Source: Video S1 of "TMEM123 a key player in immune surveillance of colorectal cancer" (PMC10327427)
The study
The authors examine TMEM123, a mucin-like membrane protein, in human T lymphocytes and colorectal cancer, using patient tissue, silencing, and live co-cultures of T cells with cancer cells.

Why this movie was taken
It belongs to the live co-culture experiments. Human CD4+ or CD8+ T cells were labelled with CFSE (green, cell body dye) and a fluorescent anti-TMEM123 antibody (Qdot-705, presumably the red-orange signal), then added to HT-29 human colon cancer cells, presumably the unlabelled cells in the grey transmitted-light image. No silencing is mentioned for this experiment. Single panel, spinning disk confocal, 20x objective. The text gives 3 h between frames over about 2 to 3 days, but no clock or scale bar is visible in the frames seen, so the timing of these 11 frames is unsure. Whether these are CD4+ or CD8+ cells, and their source (patient or healthy donor), is also unsure.

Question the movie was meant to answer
Where is the TMEM123 label on living T cells kept with cancer cells, and does its position change over time?

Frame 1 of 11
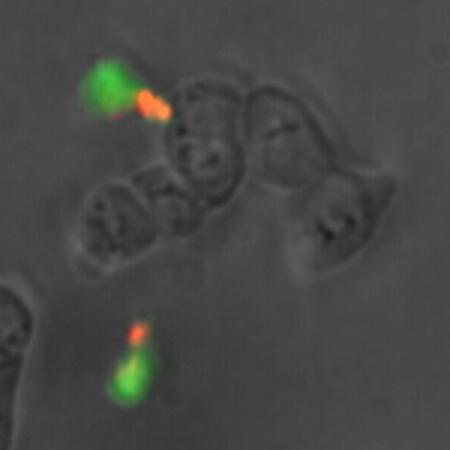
Two human T cells share the field with a small colony of HT-29 colon cancer cells, and both T cells are already polarised, with TMEM123 gathered at one end. CFSE fills each T cell body, and the antibody label forms a dense cap on a narrow extension beyond it, with only a little signal elsewhere: a trace along the edge of the larger cell and a weak patch over the body of the other. A mucin-like protein free in the membrane would be expected to ring the whole cell.

The larger T cell points its cap at an HT-29 cell and seems to touch it or nearly so. The other T cell has a cap without touching any cancer cell, so contact at this moment is not needed to keep TMEM123 polarised.

In other migrating T cells, mucins such as CD43 and PSGL-1 collect in the uropod, the rear protrusion, through ERM linkers to actin, and they are usually cleared from the centre of an immune synapse. The cap is therefore probably a uropod, but one frame gives no direction of travel, so a leading tip remains possible. Antibody cross-linking could also have tightened the cap. The coming frames can test whether TMEM123 stays at one pole, and whether that pole leads, trails or holds the cancer cell.

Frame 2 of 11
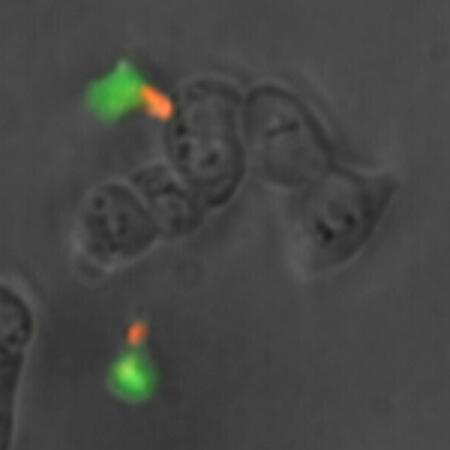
The larger T cell reshapes its body while its TMEM123 pole stays put. The CFSE-filled body goes from round to angular, pushing out a pointed projection and a broad lobe on sides away from the cancer cell, while the cap keeps its place beside the same HT-29 cell. Actin-driven protrusion away from a stable, TMEM123-rich pole fits a uropod, possibly one tethered to the cancer cell. The body has not travelled away, though, so the direction of migration is still unproven. The faint edge signal has faded, perhaps because that label joined the cap or left focus.

The other T cell becomes rounder yet keeps its smaller cap on a narrow neck, again without cancer-cell contact. Polarity therefore outlasts these shape changes in both cells.

The HT-29 cells keep nearly the same outlines and internal granules, which suggests that this interval is probably minutes rather than 3 h.

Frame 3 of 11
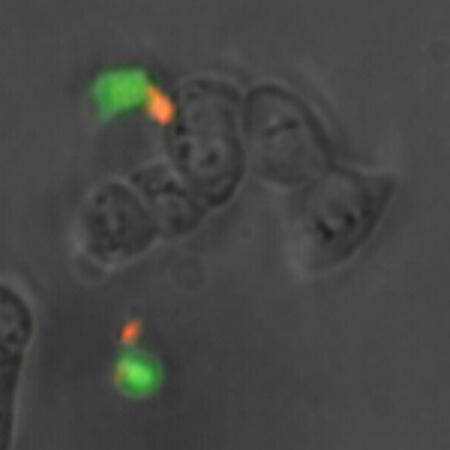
The larger T cell keeps its TMEM123 pole anchored while the cell body goes on remodelling. The pointed projection and side lobe seen earlier have been withdrawn, leaving a blockier body with a small new corner on the side away from the cancer cell. The cap tilts slightly but stays beside the same HT-29 cell. Protrusions that form and retract without carrying the cell away suggest probing by a tethered or non-migrating cell, so the uropod reading remains likely but untested by travel.

The free T cell stays rounded and pivots about its neck, the body shifting one way and the cap tip the other, with little net movement. A faint TMEM123 patch now lies on the flank of its body, where a weak signal previously overlay the cell. This may be a minor surface pool drifting in the membrane, internalised antibody, or the same patch seen after the body rotated. It has not visibly merged with the cap, so most label remains at one pole.

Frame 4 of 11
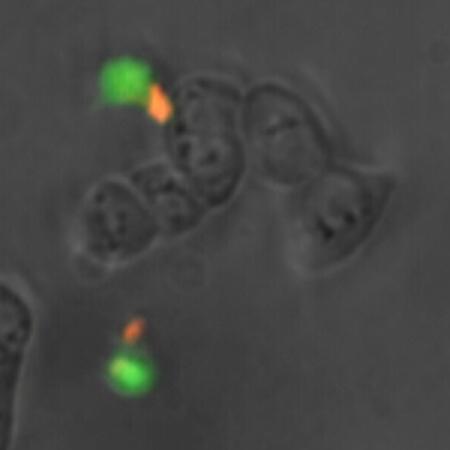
The larger T cell contracts its body into a compact, nearly round shape and swings it about the TMEM123 pole, which holds its place. The blocky corners have been pulled in, leaving only a thin, faint CFSE-filled strand on the side away from the cancer cell, probably the remnant of the retracting corner. The cap turns a little but keeps its tip beside the same HT-29 cell, as if the pole were attached and actomyosin tension were reshaping the rest. A faint TMEM123 trace now runs from the cap along the adjoining lower edge of the body, so the pole may still exchange label with nearby membrane, though a tilt of the cell could also reveal it.

The free T cell keeps swinging about its neck, its cap barely moving. Its minor TMEM123 patch, previously at the flank, now overlaps the body, which favours rotation or internalised label over steady drift into the cap. Neither cell has migrated, so the uropod reading stays untested.

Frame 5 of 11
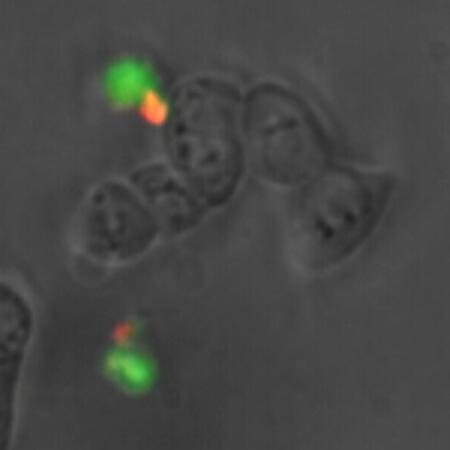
The larger T cell draws its body and TMEM123 pole closer together while staying beside the same HT-29 cell. The cap becomes shorter and blockier and its base now overlaps the edge of the rounded body, while the thin strand on the far side is no longer visible. Actomyosin contraction shortening the neck would explain this, although a tilt of the cell could look similar. A faint TMEM123 trace remains along the lower body edge, so a small pool still lies outside the cap.

The free T cell elongates obliquely and its cap swings sideways, looking smaller and weaker, probably through rotation or focus. A faint CFSE spot now sits beside the cap, which may be cytoplasm in the extension, or a colour offset if the pole moved between exposures. The minor TMEM123 patch is back at the flank, so it rocks with the body rather than draining steadily into the cap. TMEM123 polarity persists in both cells, but neither migrates.

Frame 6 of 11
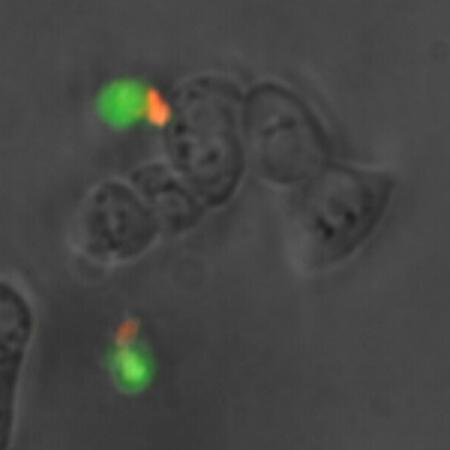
The larger T cell swings its rounded body around the TMEM123 pole by roughly half a body width, while the pole stays beside the same HT-29 cell. The cap is now a narrow wedge between the body and the cancer cell. A body that moves while its pole holds still suggests an adhesive anchor with a flexible neck, and actomyosin contraction probably drives the swing. The earlier trace along the lower body edge is gone and only a weak overlap remains at the cap's base, so that label may have joined the cap or rotated out of view.

The free T cell swings upright, and its cap stretches into an oblique strip over the place where the faint CFSE spot lay, which fits a single mobile extension. Label now reaches from this strip to the body's edge, so the flank patch is no longer distinct. This pole shifts slightly more than the body's centre does, so it does not behave as a fixed pivot like the pole of the touching cell. Neither T cell travels away, leaving front and rear unresolved.

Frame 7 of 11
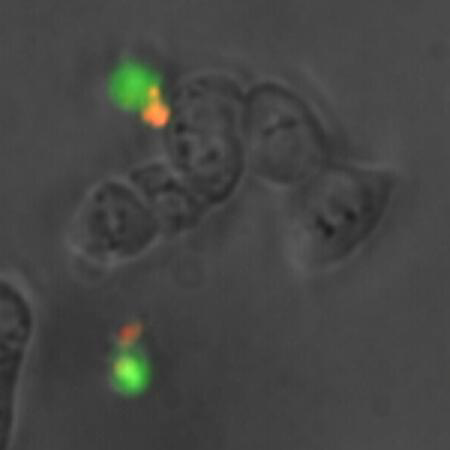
The larger T cell swings its body back around the TMEM123 pole, reversing the previous swing, by a little under half a body width. The body returns close to where it lay two frames ago while the pole barely moves, so the cell rocks about an anchored end instead of circling it or setting off along the HT-29 cell. Such reversals suggest that cortical pulling changes side while the pole holds, and they do not show which end is the front.

The cap itself has reorganised from a wedge into a rounded knob, joined by a thin labelled strand to a small TMEM123 bead over the body edge. The bead probably marks label at the base of a bent neck, though a label-filled endosome overlapping the CFSE would look similar. Either way, TMEM123 remains at one pole while its shape there changes.

The free T cell stays compact below its nearly stationary cap, and a TMEM123 patch reappears on its flank, now more than half as bright as the cap. This second pool was therefore probably hidden in the last frame, not absorbed into the cap.

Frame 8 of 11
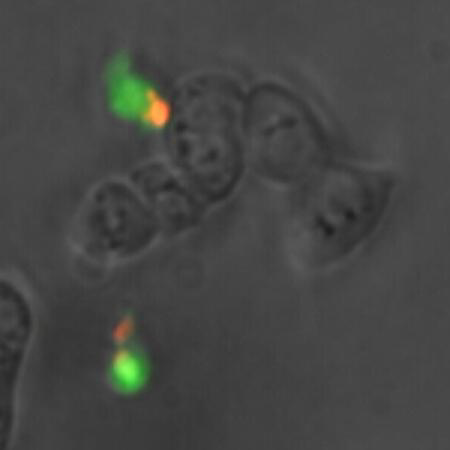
The larger T cell pushes out a broad lobe on the far side of its body from the TMEM123 pole, while that pole stays beside the same HT-29 cell. The lobe's weaker CFSE signal fits a thin, probably actin-driven protrusion, and it carries no visible TMEM123. A label-free protrusion opposite a labelled pole strengthens the front-rear reading, with TMEM123 at a uropod. Earlier protrusions were withdrawn, however, and this cell still has not travelled. The main body has also turned partway round again, so it goes on rocking about the pole without directed movement.

The cap now sits tightly against the body, and the former bead has become a short prong continuous with it. That favours label along a folded neck over a separate endosome.

The free T cell's cap tilts upright, with faint CFSE at its outer tip, perhaps cytoplasm in the extension or movement between exposures. Its TMEM123 patch lies closer to the neck and is now almost three-quarters as bright as the weakened cap, yet a dimmer gap still separates them, so merging is not shown.

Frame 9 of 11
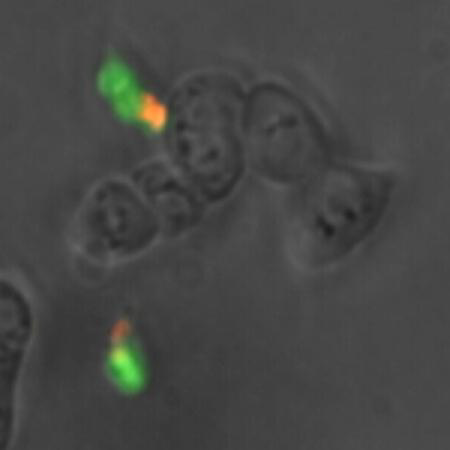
The larger T cell moves cell mass into the lobe it extended in the last frame, instead of withdrawing it as it did earlier protrusions. CFSE now fills that far end, a shallow waist separates it from the part nearer the cap, and only a thin, faint tip lies beyond. Actin-driven protrusion followed by actomyosin squeezing of cytoplasm, perhaps with the nucleus, would produce this elongation. TMEM123 stays at the opposite pole, so this is the best support so far for a uropod. The cap has edged only slightly away from the HT-29 cell, too little to show that the rear has released or that migration has begun. Its knob has become a jagged block, so the labelled membrane is still reshaping without spreading over the body.

The free T cell also elongates and tilts, with its cap sitting closer to the body. Its TMEM123 patch now overlaps the CFSE just below the neck and looks about as bright as the dimmed cap. Much of this cell's visible label therefore lies outside the cap, although still on the same side of the cell. A dimmer gap keeps the two pools distinct.

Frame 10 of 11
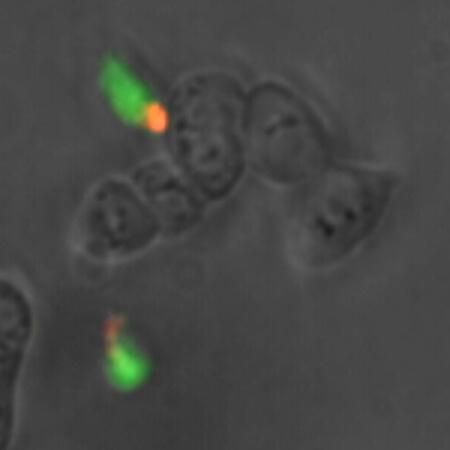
The larger T cell evens out into a smooth, tapered body with its TMEM123 pole still against the same HT-29 cell. The waist is gone and the brightest CFSE now lies mid-body, so cytoplasm, perhaps with the nucleus, has moved partly back toward the cap. The far end has not advanced. The cap has closed up to the cancer cell again, at a place about a tenth of a body width further along its flank, so the pole can slide slowly and its slight shift last frame was not rear release. The jagged cap has become a compact oval, probably as cortical actomyosin rounds up the labelled membrane. The cell has a uropod-like front-rear shape, but still no travel to confirm it.

The free T cell rounds its body while its cap stretches into a thin, weaker strand with a forked tip. The strand now runs down the neck to the TMEM123 patch at the body's edge. The two pools may therefore share one stretch of membrane, though overlap in projection could also join them. TMEM123 stays on the same side of both cells.

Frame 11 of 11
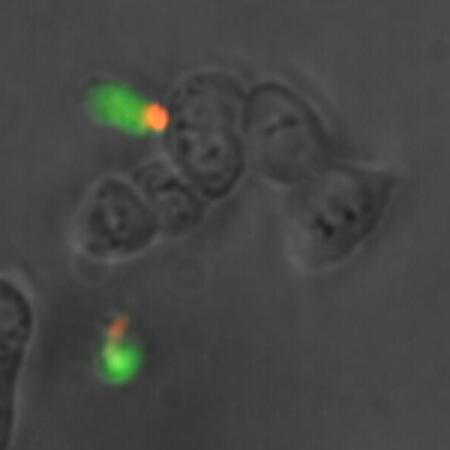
The larger T cell swings its whole elongated body about the TMEM123 pole by roughly 25 degrees, while that pole stays against the same HT-29 cell. The body keeps its front-rear shape but becomes slightly shorter, with a broader, fainter, label-free far end that probably spreads as a thin protrusion. The cap only rounds up a little, so the anchored pole acts as a hinge for a motile body.

The free T cell rounds and draws closer to its cap, whose forked strand has condensed into a short oblique strip. Weak TMEM123 still marks the neck and body edge, which keeps a shared stretch of membrane plausible.

Over these frames TMEM123 stays polarised in both cells, with or without cancer-cell contact, while bodies pivot and protrusions come and go. A uropod remains the likeliest site, but neither cell migrates to prove it, and antibody cross-linking could still contribute. No HT-29 cell visibly dies, so the movie shows persistent polarity, not killing.

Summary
T cells sort membrane proteins and cytoskeleton into distinct ends. Here both T cells hold labelled TMEM123 in a cap at one pole, while actin and myosin probably reshape the CFSE-filled body. The larger cell, beside an HT-29 cell throughout, extends and withdraws small protrusions (frames 2-4), rounds up and rocks about its cap, swinging one way (6) and back (7), then extends a label-free lobe opposite it (8), elongates (9-10) and pivots again by about 25 degrees (11). Its cap shortens by about a third into a round knob and slides slowly, about a third of a body width in all, along the HT-29 cell. The free T cell rounds, elongates and rocks about its neck; its body shifts about 0.4 body width, partly sideways and partly toward its cap. Neither shows directed migration, and no HT-29 cell visibly divides or dies. With no clock, only frame numbers are secure: 3 h intervals would give about 30 h, but the cancer cells keep almost the same outlines and granules throughout. In a companion movie of the paper with a 10 min clock, T cells lie in quite different places from one frame to the next, so the intervals here are probably minutes or less, if conditions are comparable.

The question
The movie answers the question partly. Location is clear: a TMEM123 cap marks one pole of both T cells in all 11 frames. The free cell also has a second pool near the neck or over the body, fainter than the cap at first but about as bright as the dimmed cap in frame 9. The caps change shape and tilt but do not spread around the cell or switch poles, even during the body swings (frames 4-7) and elongation (8-11). The free cell shows that visible cancer-cell contact is not needed to maintain polarity. The movie does not identify the pole: a uropod is likeliest, especially from frames 8-11, and in the clocked companion movie label often sits on the narrow end of elongated T cells, but no migration here confirms it. Two cells, possible antibody-induced capping and uncertain timing limit generality.

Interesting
1. The larger cell's TMEM123 pole acts as a hinge while the body swings, most clearly in frames 5-7 and 11, when the body moves about a third to nearly half of its width and the cap hardly at all. The free cell's pole does not: it shifts about as much as its body. Adhesion to the HT-29 cell could anchor the touching pole. I am fairly sure of the pivoting, unsure of adhesion. Adhesion-site imaging, integrin blockade and TMEM123 silencing would test it.

2. The larger cell's cap stays bright and compacts beside the cancer cell, whereas the free cell's cap loses more than half its signal by frame 5 and then stays low. Contact might stabilise TMEM123 there, but focus, rotation or label loss could explain it, and the larger cap is partly saturated, which would hide a loss. Confidence is low. Z-stacks of many touching and free cells, using monovalent labelling, would test this.

3. The free cell keeps a second TMEM123 patch over its body or neck, seeming to connect with the cap in frames 6, 10 and 11. It may be surface membrane exchanging with the cap, or internalised antibody. The patch is fairly certain, its nature is not. Acid stripping would separate surface from internal label, and photobleaching tagged TMEM123 would test exchange.

